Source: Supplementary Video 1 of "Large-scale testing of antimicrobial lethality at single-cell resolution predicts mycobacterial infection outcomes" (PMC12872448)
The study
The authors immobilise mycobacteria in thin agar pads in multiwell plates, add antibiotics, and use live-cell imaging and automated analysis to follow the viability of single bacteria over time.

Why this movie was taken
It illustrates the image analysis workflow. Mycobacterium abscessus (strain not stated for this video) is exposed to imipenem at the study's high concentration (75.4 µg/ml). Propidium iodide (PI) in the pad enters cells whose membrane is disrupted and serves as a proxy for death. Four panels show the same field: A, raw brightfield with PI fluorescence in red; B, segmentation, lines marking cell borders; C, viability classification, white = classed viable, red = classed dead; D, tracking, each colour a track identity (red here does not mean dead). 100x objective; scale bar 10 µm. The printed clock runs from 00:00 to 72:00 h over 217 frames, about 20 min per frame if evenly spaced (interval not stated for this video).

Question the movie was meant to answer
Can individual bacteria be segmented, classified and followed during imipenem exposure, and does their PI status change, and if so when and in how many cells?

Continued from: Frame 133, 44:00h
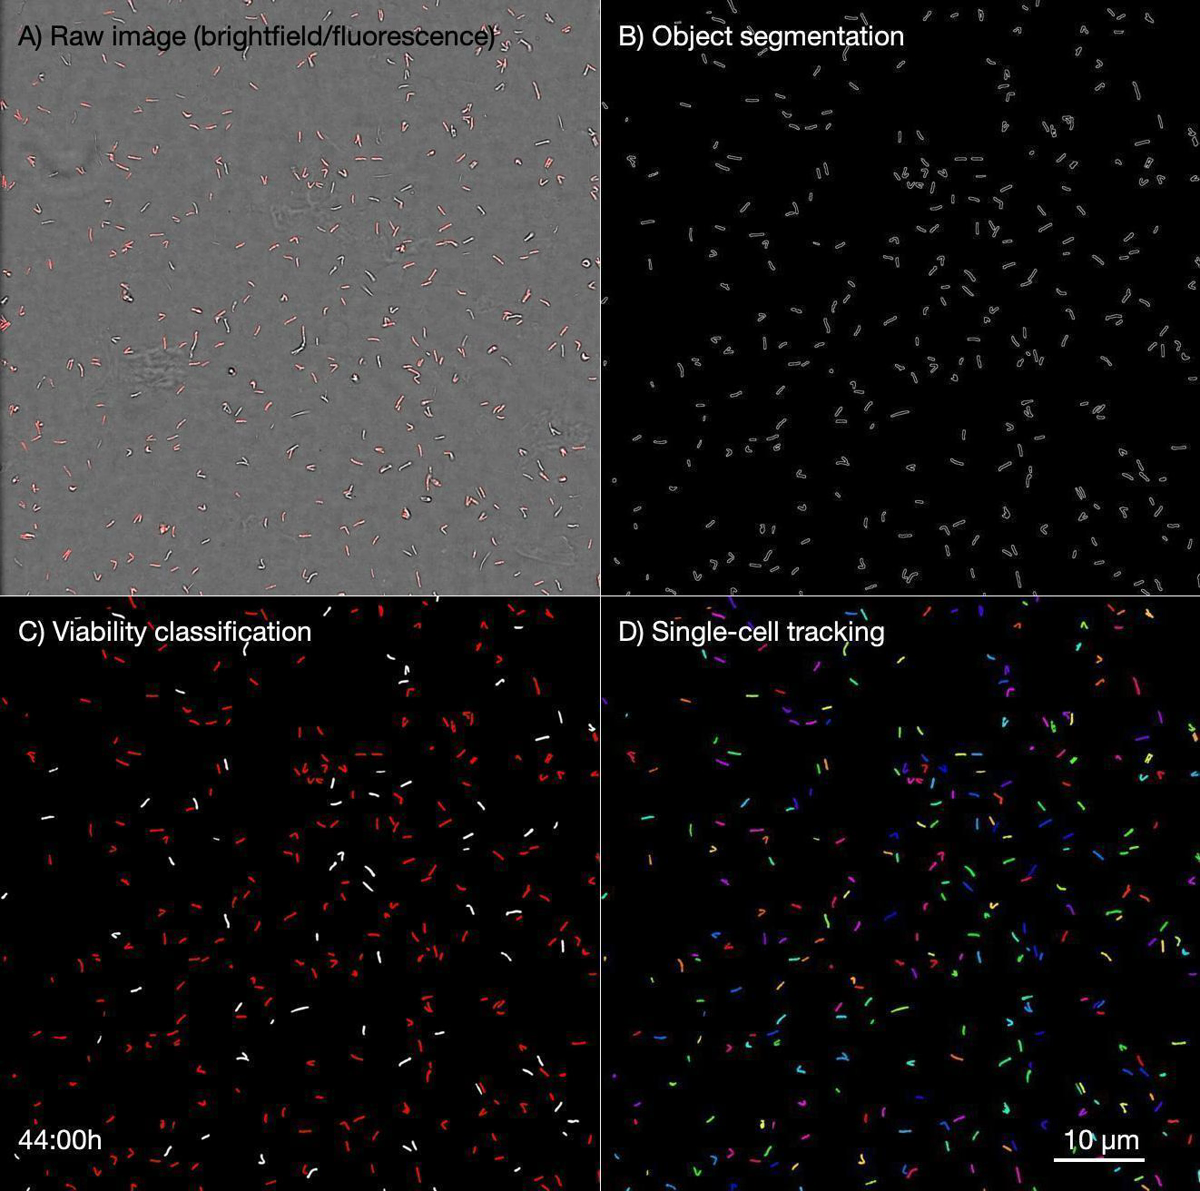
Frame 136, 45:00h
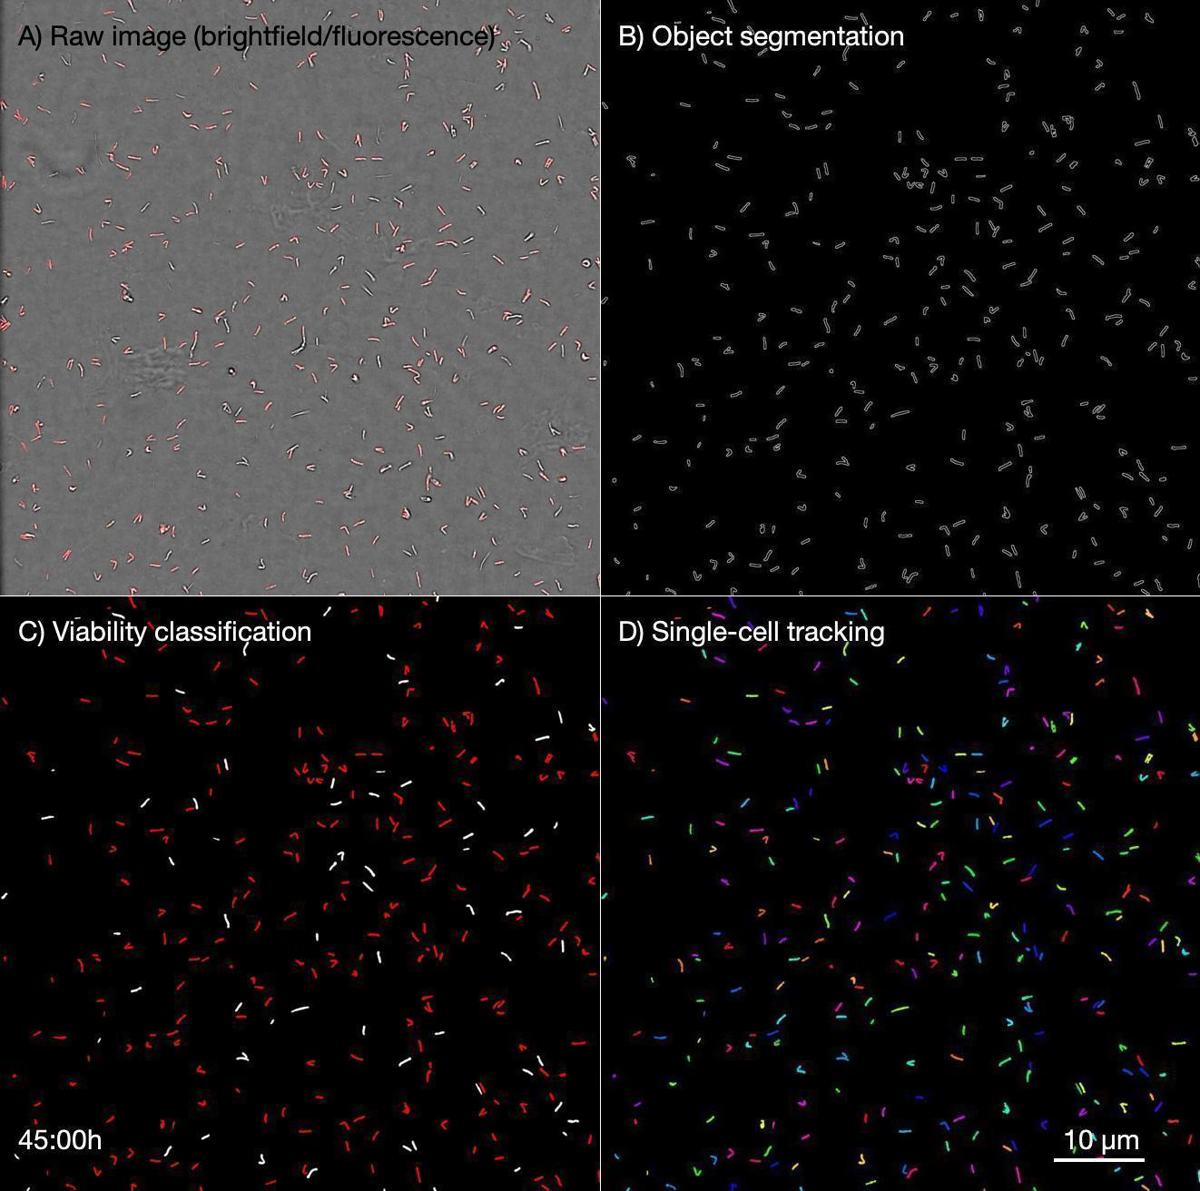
Most survivors keep their membranes intact through this hour: at most one or two classified cells become PI-positive. The clearest candidate is a cell in the small column near the top, right of centre, whose close neighbours still exclude PI. That again fits wall damage reaching its limit one cell at a time rather than through a shared shock.

The rods I described as giving way below and to the right of the early-dying patch show no further cluster of losses, and several there remain PI-negative. The slight quickening I suggested before 44:00 h is therefore not seen to continue, but one hour with so few deaths cannot separate a real change in risk from chance.

Survivors and dead cells keep the same positions and outlines, with no clear elongation, division or lysis. Growth still appears arrested, and intact membranes alone do not show that these cells could recover.

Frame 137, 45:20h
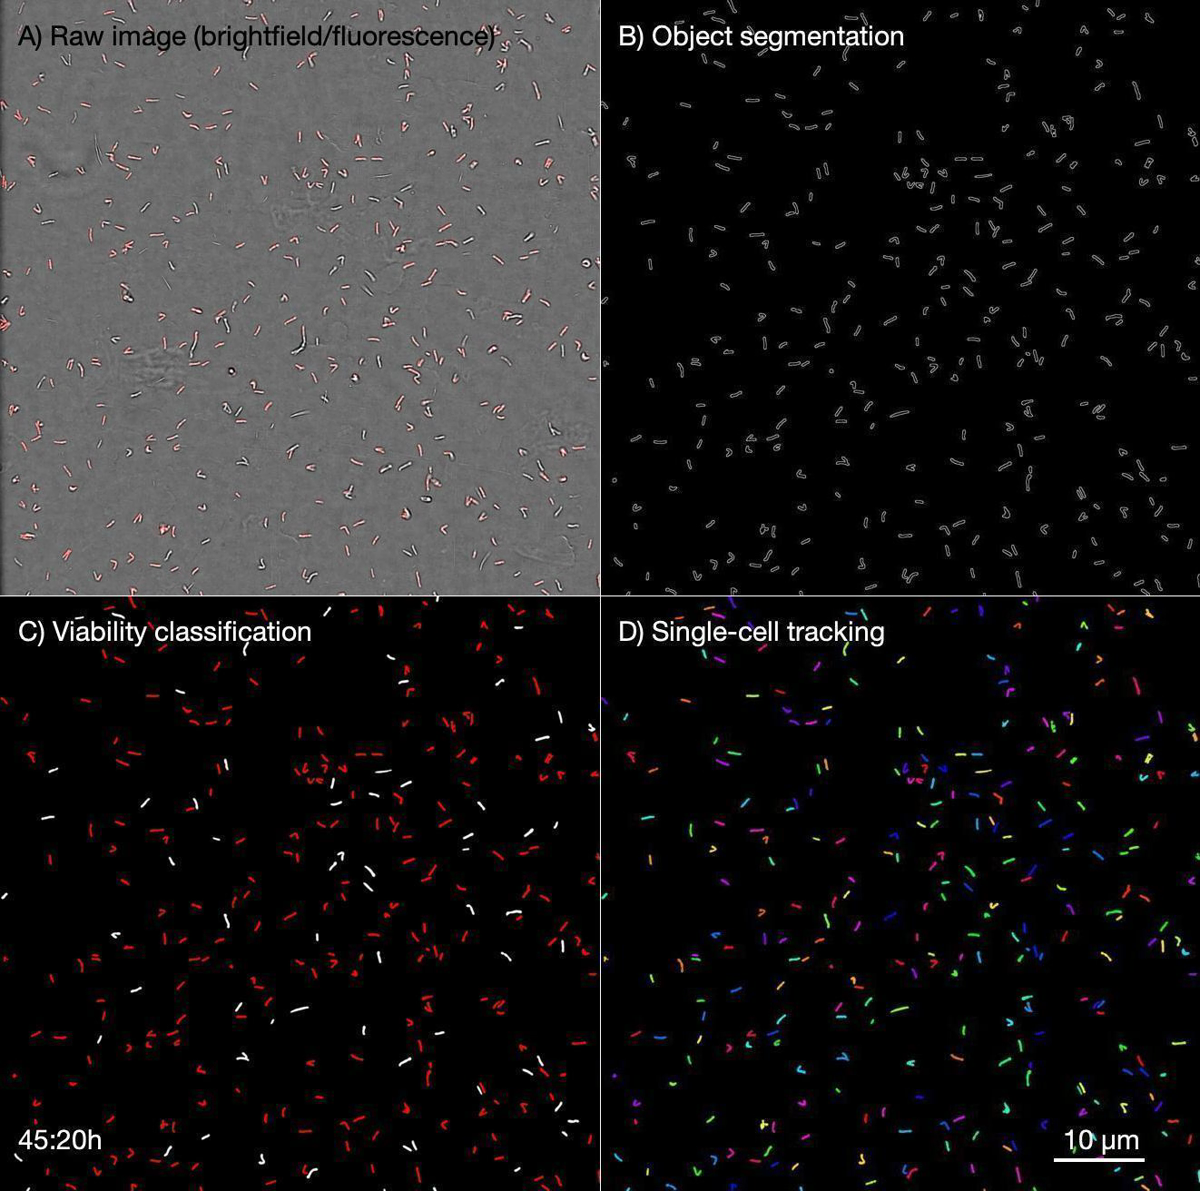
Nearly all the surviving cells keep their membranes intact over these 20 minutes: no PI-negative rod clearly turns PI-positive, and those already dead stay PI-positive in their original outlines. Survivors beside the early-dying patch still exclude PI close to permeabilised neighbours, so differences between nearby cells persist. With deaths now this rare, such a quiet interval is expected and does not show that wall damage has stopped.

One rod in the upper left is newly counted as viable, and a survivor near the early-dying patch looks longer in the classification. Both changes follow fuller segmentation of cells already in place, so neither should be read as resealing, growth or division. The raw image gives no clear sign of elongation or lysis, leaving the survivors apparently arrested but of unknown ability to recover.

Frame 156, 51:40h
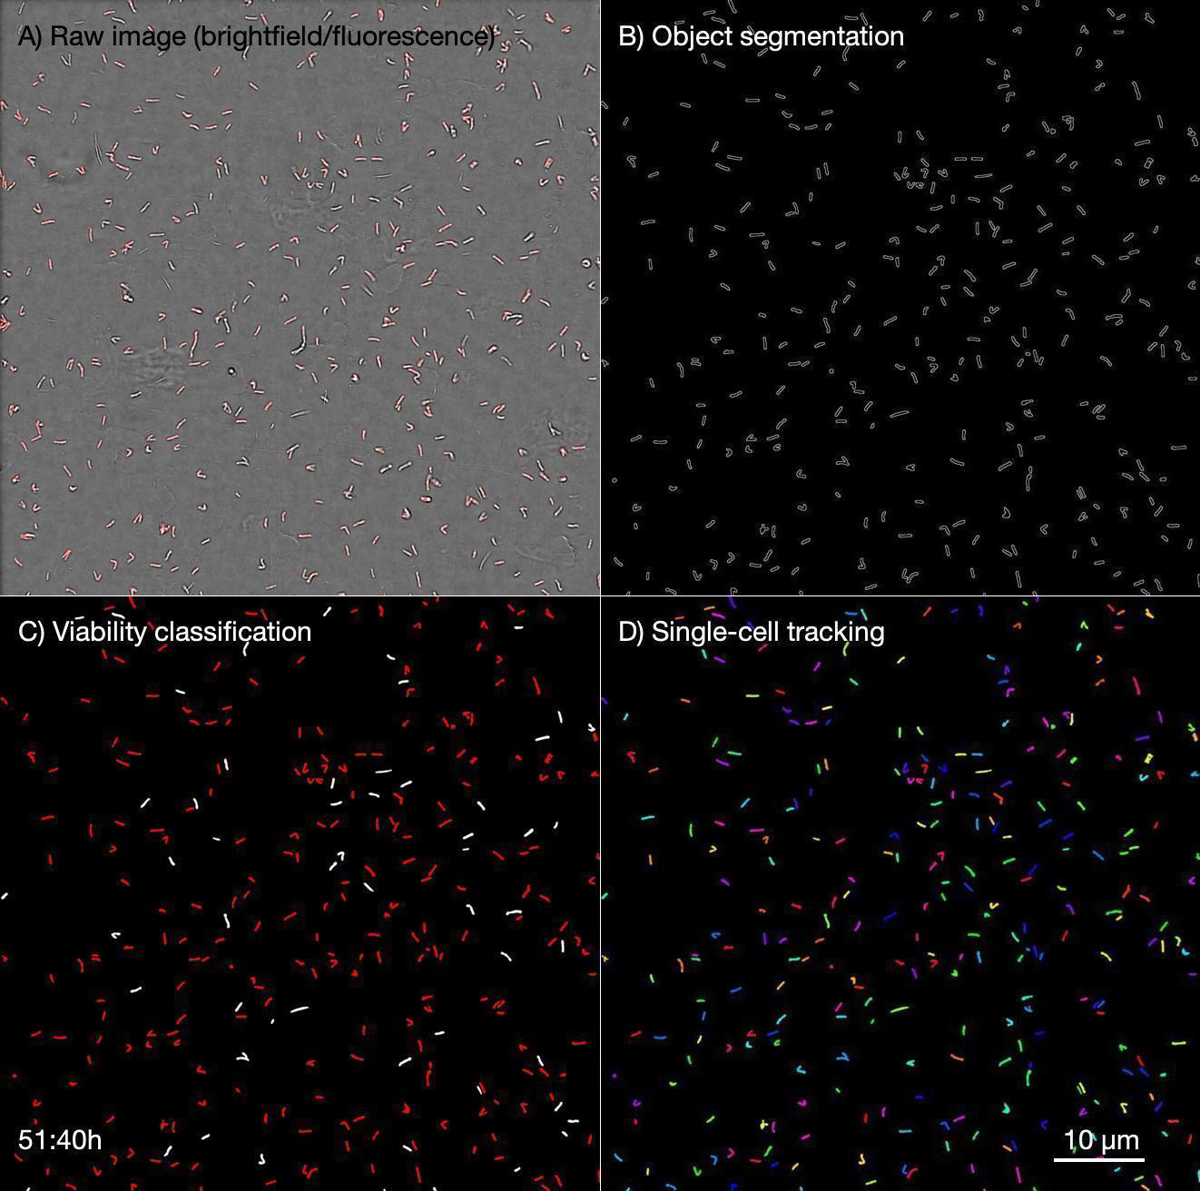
Membrane failure continues as a low, steady trickle: about 12 classified cells admit PI in just over six hours, from a pool of about 64. Each survivor's risk is much the same as in the similar interval before 44:00 h, so the modest late quickening I raised there has held rather than faded. Only about fifty classified cells still exclude PI, so around four-fifths now count as dead.

New losses include separate rods near the left edge, a rod below the early-dying patch and two in the centre of the field. Neighbours of the rod below the patch still exclude PI, which again favours cell-by-cell failure over a shared shock. After two days, such deaths could be delayed consequences of early wall damage or attrition of arrested cells in the pad, and need not mean that imipenem is still active.

Survivors show no clear elongation or division, and dead cells keep their outlines. Apparent arrest without visible regrowth persists, with recovery still untested.

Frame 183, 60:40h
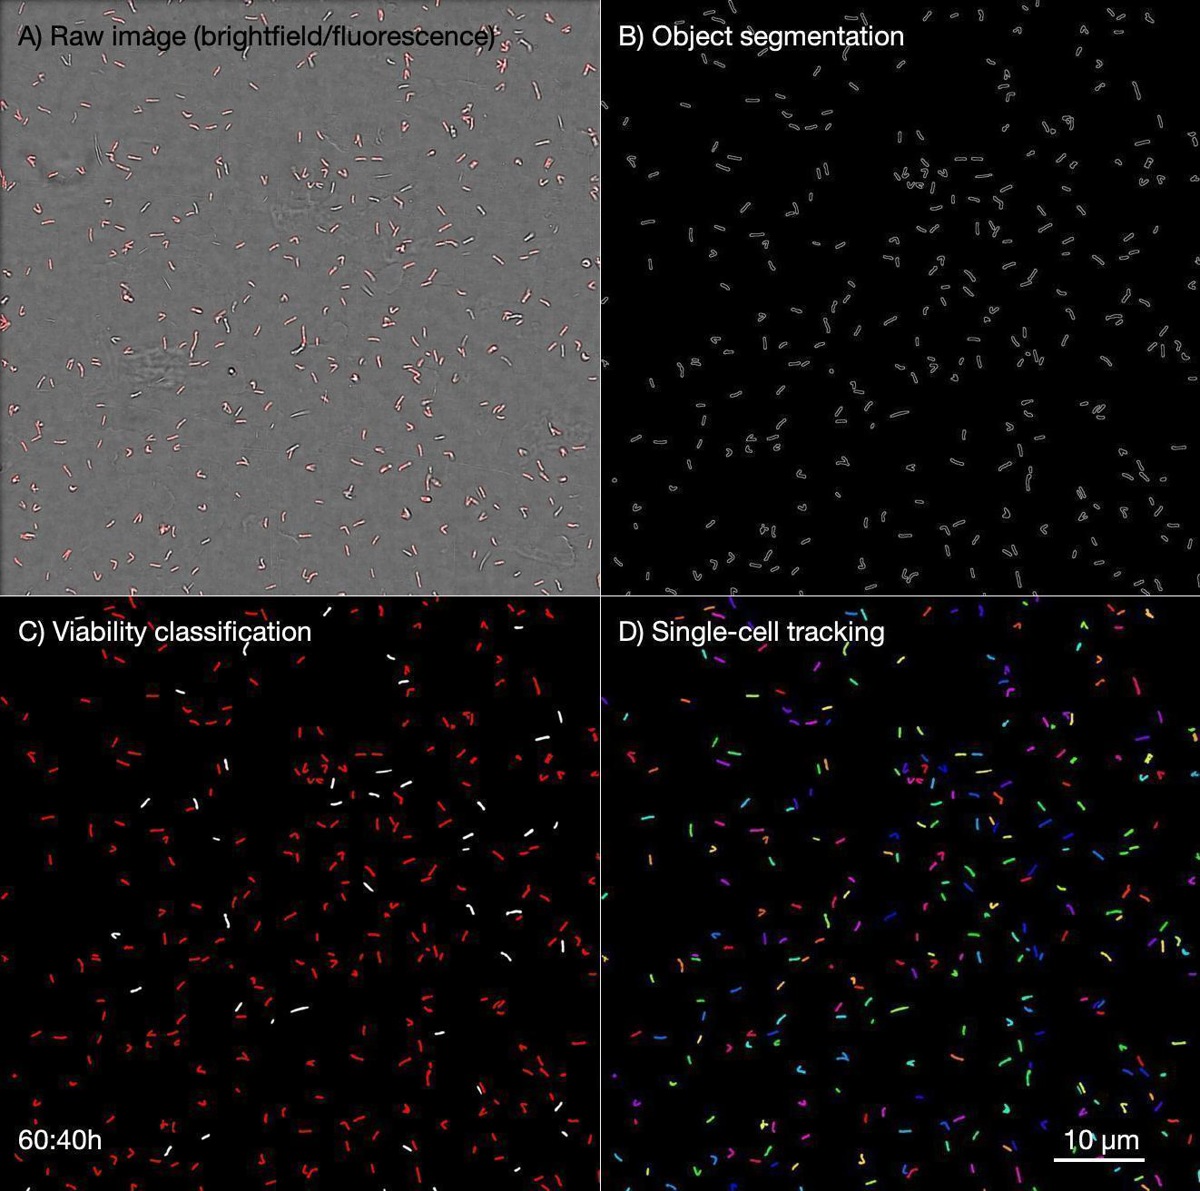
Membrane failure continues at a low rate: roughly ten classified cells admit PI over nine hours, leaving about forty that still exclude it. Set against the shrinking pool of survivors, their risk looks much the same as before 51:40 h. The remaining cells are therefore not yet a stable, fully protected group, although these small counts cannot exclude a modest change.

Two neighbouring cells just below the early-dying patch both become PI-positive, perhaps through shared ancestry or local conditions. Others fail separately in the lower field and near the edges. Several rods immediately right of the patch still keep their membranes intact, so this neighbourhood continues to die unevenly. Such late losses could follow slow wall damage or prolonged arrest and depletion; PI cannot distinguish them.

Survivors show no clear elongation or division after 60 hours, so there is still no visible regrowth. Newly PI-positive cells remain in place with their outlines preserved, again without obvious lysis.

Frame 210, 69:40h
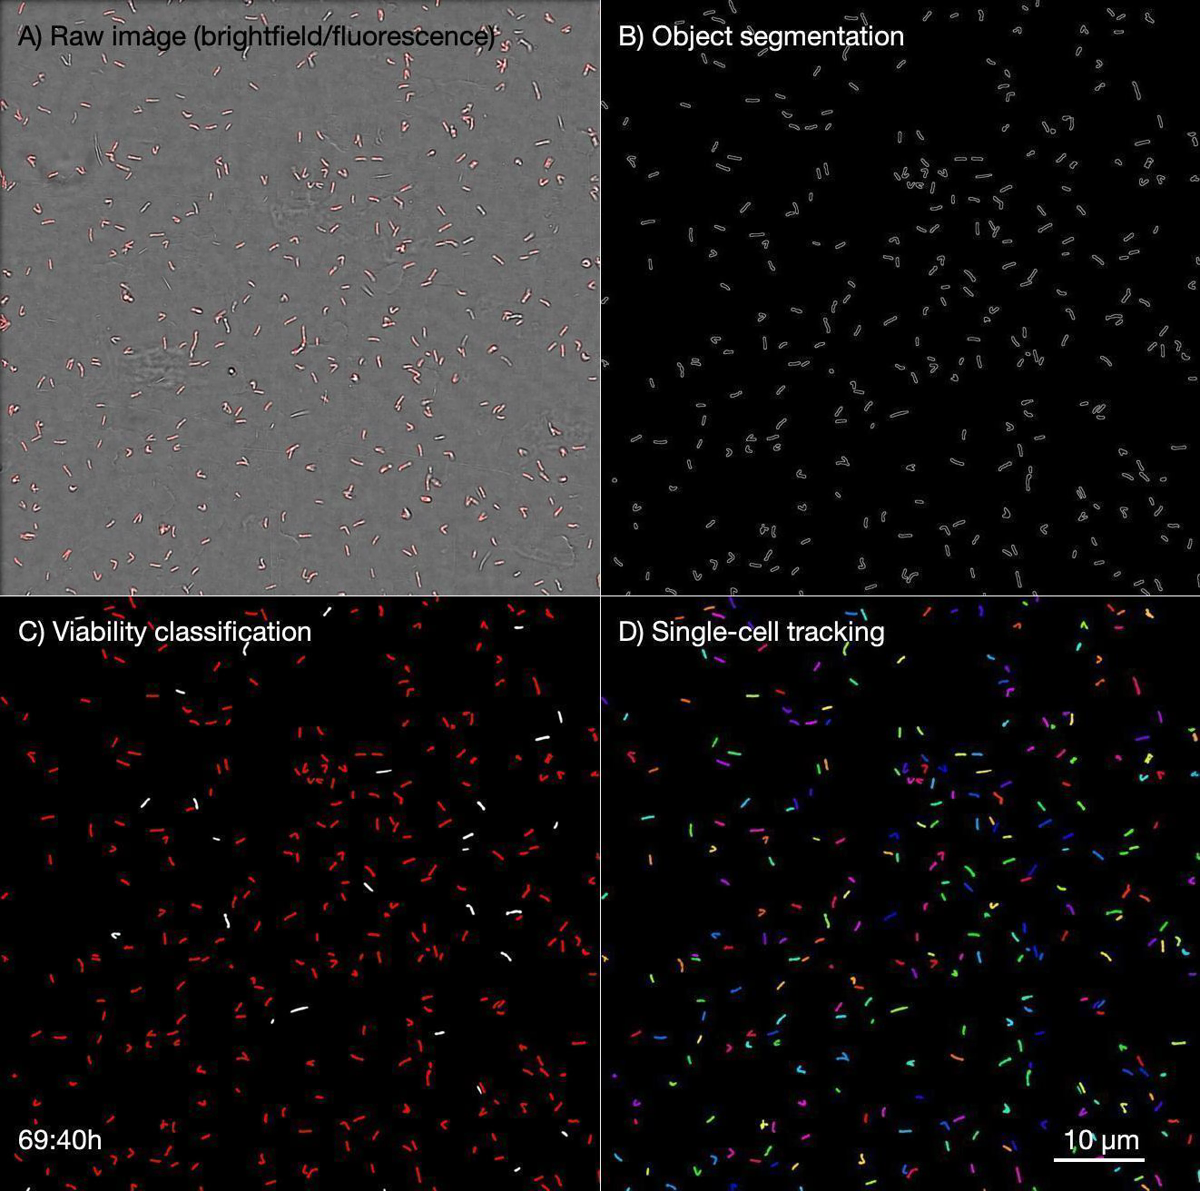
Membrane failure has quickened among the last survivors: roughly 15 of about 40 classified cells admit PI over nine hours, against about ten of fifty in the previous nine. Only about 25 still exclude PI, so around nine-tenths are now classed dead. The counts are small, but they weaken my earlier reading of a roughly constant risk. Imipenem has probably lost activity by now, so late failure may reflect unrepaired wall damage, energy depletion or prolonged stress in the pad; without an untreated control these cannot be separated.

The resistant rods beside the early-dying patch have nearly all given way, leaving one clear survivor, so their protection was mostly delay. In the column near the top, two neighbours fail one after the other, again cell by cell. A large curved cell near the centre, apparently unclassified, also becomes PI-positive while keeping its outline. The remaining PI-negative rods show no clear elongation or division.

